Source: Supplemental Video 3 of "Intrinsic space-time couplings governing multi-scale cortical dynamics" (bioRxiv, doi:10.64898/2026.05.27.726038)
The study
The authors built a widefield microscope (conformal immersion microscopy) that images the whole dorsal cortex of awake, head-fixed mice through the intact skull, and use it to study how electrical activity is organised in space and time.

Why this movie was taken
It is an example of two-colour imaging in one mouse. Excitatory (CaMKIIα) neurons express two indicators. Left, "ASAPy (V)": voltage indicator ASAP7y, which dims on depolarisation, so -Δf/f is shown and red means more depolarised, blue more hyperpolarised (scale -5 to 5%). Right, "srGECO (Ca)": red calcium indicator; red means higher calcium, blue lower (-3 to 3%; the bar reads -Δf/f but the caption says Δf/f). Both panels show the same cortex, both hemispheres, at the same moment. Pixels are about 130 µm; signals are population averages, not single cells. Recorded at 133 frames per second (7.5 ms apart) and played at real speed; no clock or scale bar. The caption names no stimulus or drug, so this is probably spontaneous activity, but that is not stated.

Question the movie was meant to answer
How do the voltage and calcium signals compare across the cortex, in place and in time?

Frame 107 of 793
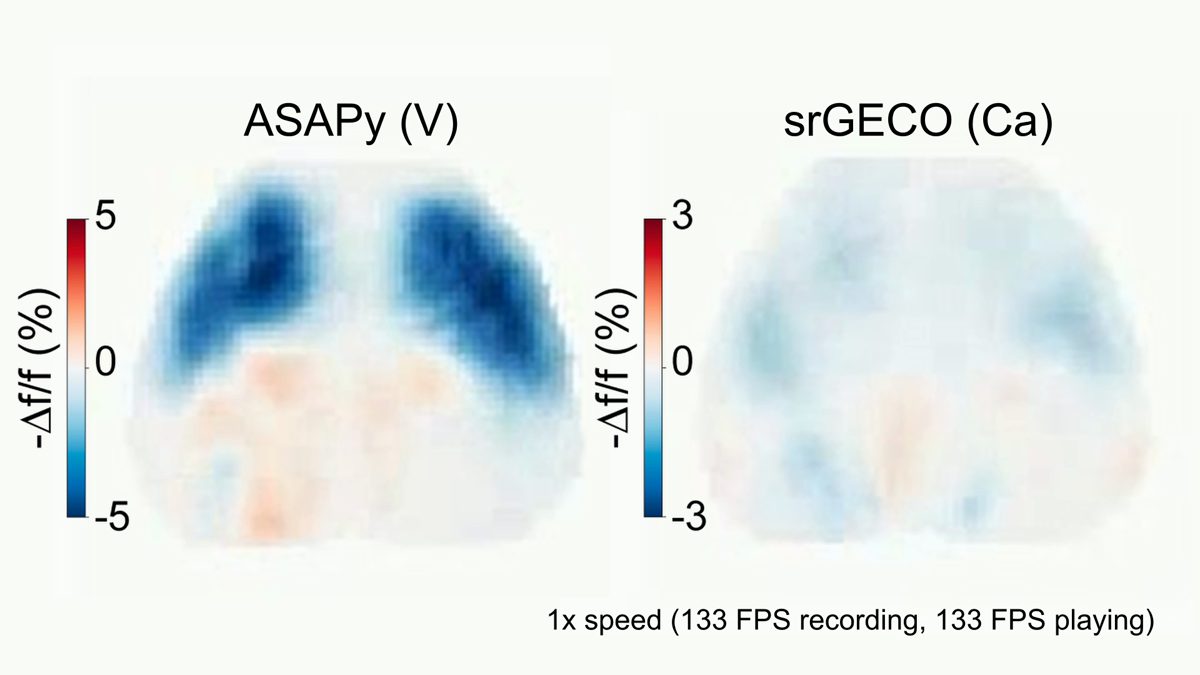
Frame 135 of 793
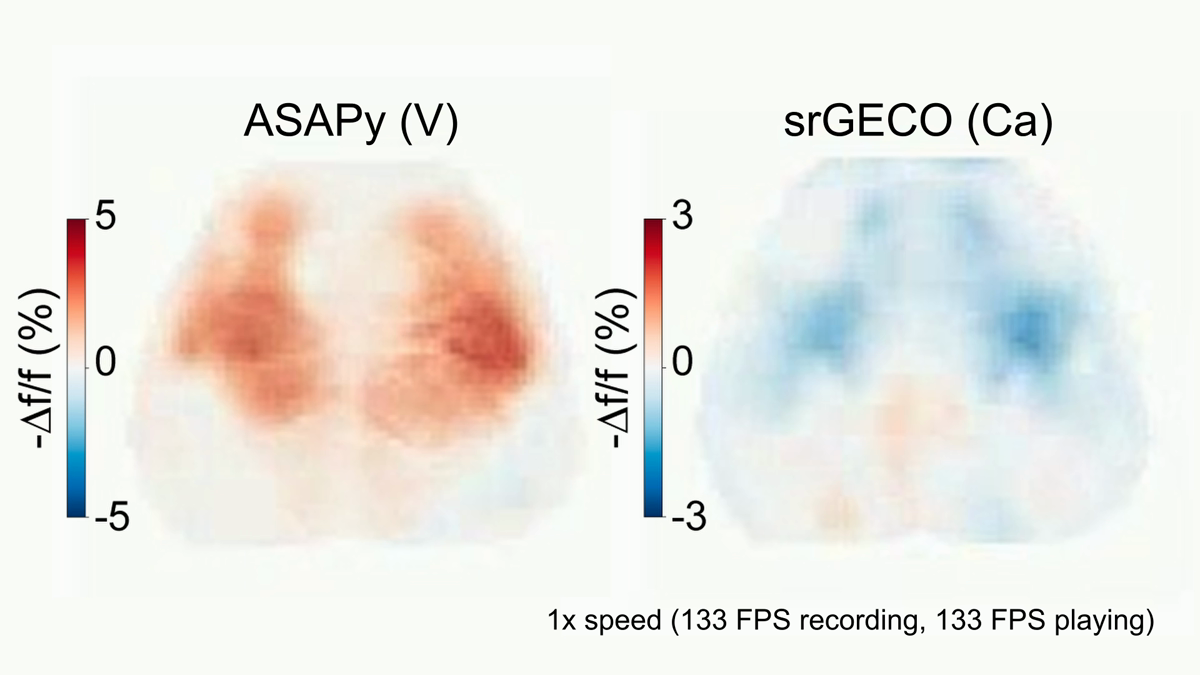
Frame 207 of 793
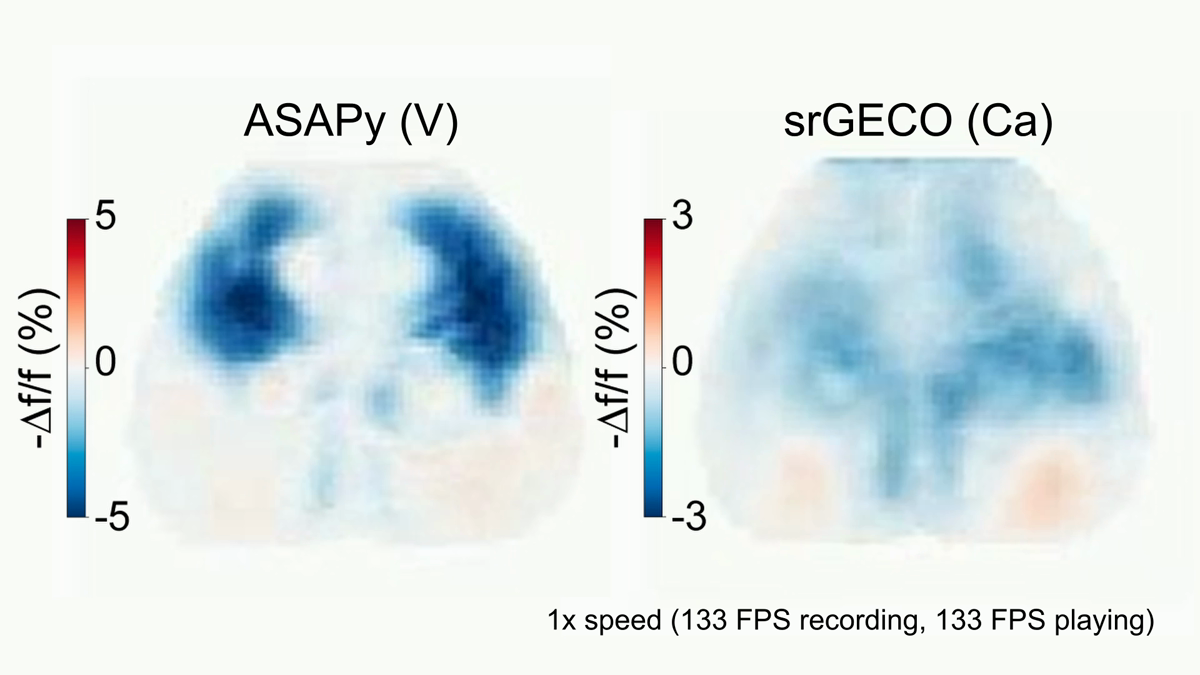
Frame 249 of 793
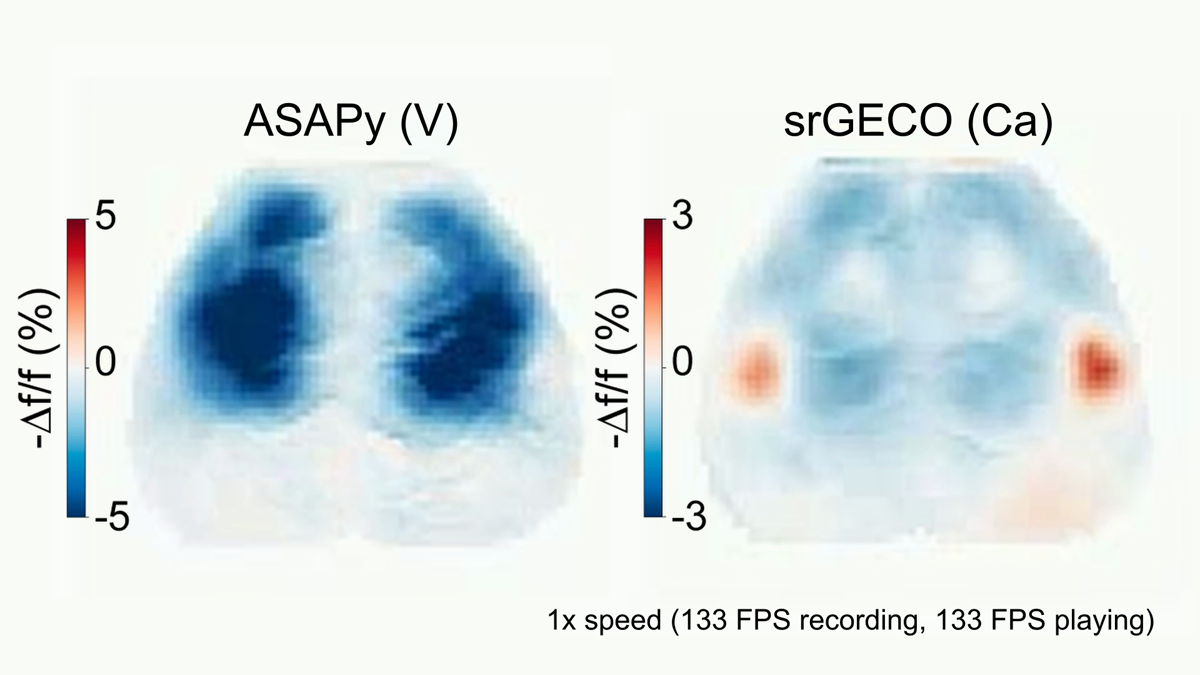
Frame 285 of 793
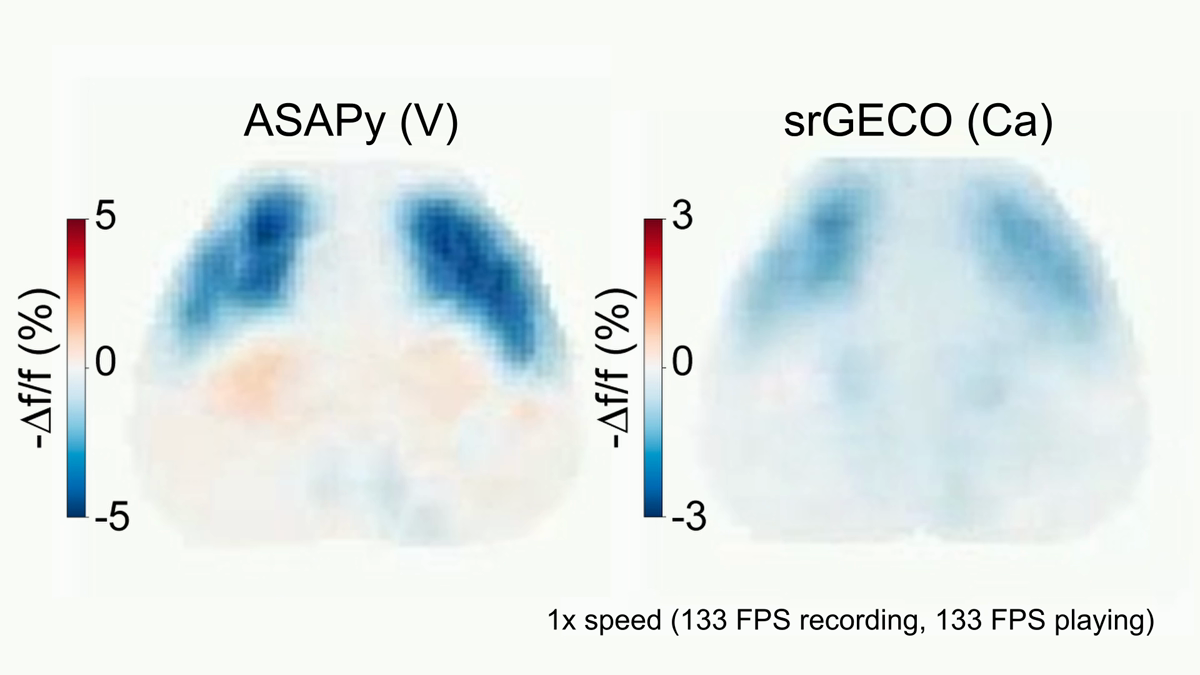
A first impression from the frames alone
A possible stereotyped precursor: small hyperpolarised islands around mildly depolarised cortex shortly before a large trough. Frames 422 and 628 are strikingly alike. Paired central cortex is mildly depolarised and ringed by small hyperpolarised patches in medial frontal cortex, laterally in the same hemisphere, and posteriorly. A major burst follows within about 3 to 9 movie frames (425, 631-637). Related scattered dips appear in frames 93, 278, 690 and 772, each also shortly before a large swing. Inference: local withdrawal of excitation or recruitment of inhibition may begin at several nodes before a shared thalamocortical loop pulls the whole network down. A precursor in excitatory voltage could predict bursts before calcium shows them.

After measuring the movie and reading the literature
Patchy voltage maps do not reliably forecast troughs
Small patches of hyperpolarised cortex do sometimes appear before a large brain-wide voltage dip, but they differ each time, usually lead to nothing, and add no detectable warning beyond the voltage map becoming more uneven.

The tests that matter came out against a stereotyped precursor. In the main movie, maps just before 14 trough onsets share no layout, predict side in only 7 of 14, and add no significant warning beyond overall map unevenness. Full-rate, held-out prediction could not be run.

The first reader noticed two voltage maps, shortly before large hyperpolarising troughs, with depolarised central cortex surrounded by small hyperpolarised patches. The patches are really there and exceed the noise the paper plots (my estimate). The resemblance is weaker than it looks: r = 0.51, and frame 629 ranks 21st of 293 non-trough frames as a match to frame 421.

The file omits recorded frames. Movie lengths and calcium lag suggest about 42 ms per file frame (inference), so "3 to 9 frames" is roughly 125-375 ms, about one cycle of a 3-4 Hz fluctuation.

In quiet periods, a trough followed 10 of 31 patchy frames within two decoded frames, against 14% of others (p = 0.022, uncorrected). Saline in Video 4 gives 11 of 36 against 12%. But 21 of 31 led to nothing. When patchy labels were shuffled among equally uneven frames, 7.6 and 8.2 hits were expected, and the excess was not significant (p = 0.17 and 0.14). Ketamine, diazepam and LSD show no raw enrichment, and Video 1 goes the other way, 3 of 40.

Maps one decoded frame before onset are no more alike than quiet maps (-0.004 vs 0.112). The same test finds a consistent pre-trough map under ketamine, so it can detect one; that map is depolarised rather than ringed by islands.

The simplest account is that activity is already becoming uneven as fluctuations grow: spatial SD rises from 0.42 to 0.57 before onset. Maps about 170 ms before a trough are the reverse of it (-0.49), as expected half a cycle earlier, though this was found post hoc and rhythmicity across the movie is weak. Patchy maps also follow troughs: 16 of 47 lie within two decoded frames after one.

A leading-edge contribution is real in Video 1, ketamine and diazepam, where the preceding frame resembles its own trough, but not in the main movie or saline. The authors' diazepam examples begin with patchy maps that differ between events (Extended Data Fig 7d), and their two-colour figures show no pre-event analysis.

Published work already describes co-existing small voltage patterns in awake cortex (PMC10015011). The proposed mechanism, local inhibition feeding a thalamocortical loop, is untested: neither interneurons nor thalamus were recorded. I would not pursue this from these movies.

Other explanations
1. Leading edge of the trough, caught mid-transition. About 10% as main cause here. For: Extended Data Fig 7d (35 ms steps) has patchy maps at the marked start of some diazepam events. In Video 1, ketamine and diazepam the map one frame before resembles its own onset map more than others (0.58 vs 0.02; 0.58 vs -0.02; 0.04 vs -0.15; p < 0.005 each). Against: not so in the main movie (-0.06 vs -0.07, p = 0.45) or saline (-0.17 vs -0.02, p = 0.94), where sampling is about 83 ms; at 421 the islands fade by 423 before the trough at 425.
2. A stereotyped network precursor (first reader). About 3%. For: nominal p of about 0.02 in two recordings. Against: no shared map in 14 onsets, template AUC 0.43, 21 of 31 false alarms, side 7 of 14, no excess given unevenness, opposite direction in Video 1.
3. Noise, compression or haemodynamics. About 5%. For: codec blocks in faint areas; vessel-patterned signal at frames 613 and 617. Against: islands are far above plotted noise and smooth, unlike vessels.
4. Local inhibition or a shared thalamocortical loop: untestable here, since only CaMKIIα-cell voltage and calcium in dorsal cortex were imaged.

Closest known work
Nearest: PMC10015011 (opened, passages): voltage imaging of awake mice; sources, sinks and saddles occupying small areas co-exist in a frame and are commoner in wakefulness. Same: small local voltage patterns in awake cortex. Differs: no test, in the passages read, of whether they precede large troughs.
PMC12894671 (opened, passages): spontaneous 5-Hz bouts in pyramidal-cell voltage of awake mice, V1 and retrosplenial cortex about 18 ms apart. Same: recurrent population voltage swings at a few Hz. Differs: regions, indicator, no precursor map.
PMC7835516 (opened, passages): under isoflurane in rats, bursts start at a shifting, variable focus and typically spread within 100 ms. Same: variable focal start. Differs: calcium dye, anaesthesia, onset of activation rather than a trough.
PMC5401891 (not opened; search abstract): repertoire of GEVI slow-wave motifs from barbiturate anaesthesia to sedation.
None of six searches returned hyperpolarised islands predicting awake troughs. Nothing is left as new: the one addition, raw enrichment in 2 recordings, does not survive control for map unevenness.

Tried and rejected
Template matching to frame 421, with and without mirroring and mean removal: no relation to time before a trough (good matches 0.12 one decoded frame before, 0.13 nine or more before). Varying thresholds, island number, trough size, gap and look-ahead: unstable. Onset-aligned averages: no ring. Permutation within spatial-SD quintiles: no significant excess in any of 5 recordings. Dropping the frame immediately before a trough: 0.16 vs 0.07 main, 0.14 vs 0.06 saline, untested; 0.05 vs 0.12 in Video 1. Side: 7 of 14 main, 8 of 14 saline, 16 of 22 Video 1, 13 of 23 ketamine, 6 of 22 diazepam: inconsistent. Results against my own reading: leading-edge similarity in Video 1, ketamine and diazepam; SD does not predict in diazepam (AUC 0.58 falling to 0.49 without the last frame); consistent lag -2 maps in ketamine (p < 0.001), Video 1 (p = 0.010) and diazepam (p = 0.044), and an LSD lag -1 map from 4 onsets (p = 0.038), so some recordings do have a common pre-trough map. Onset averages at lag -2 in the first three are depolarised, not island rings. File frames 7.5 ms apart: rejected, since calcium lag would be about 11 ms.

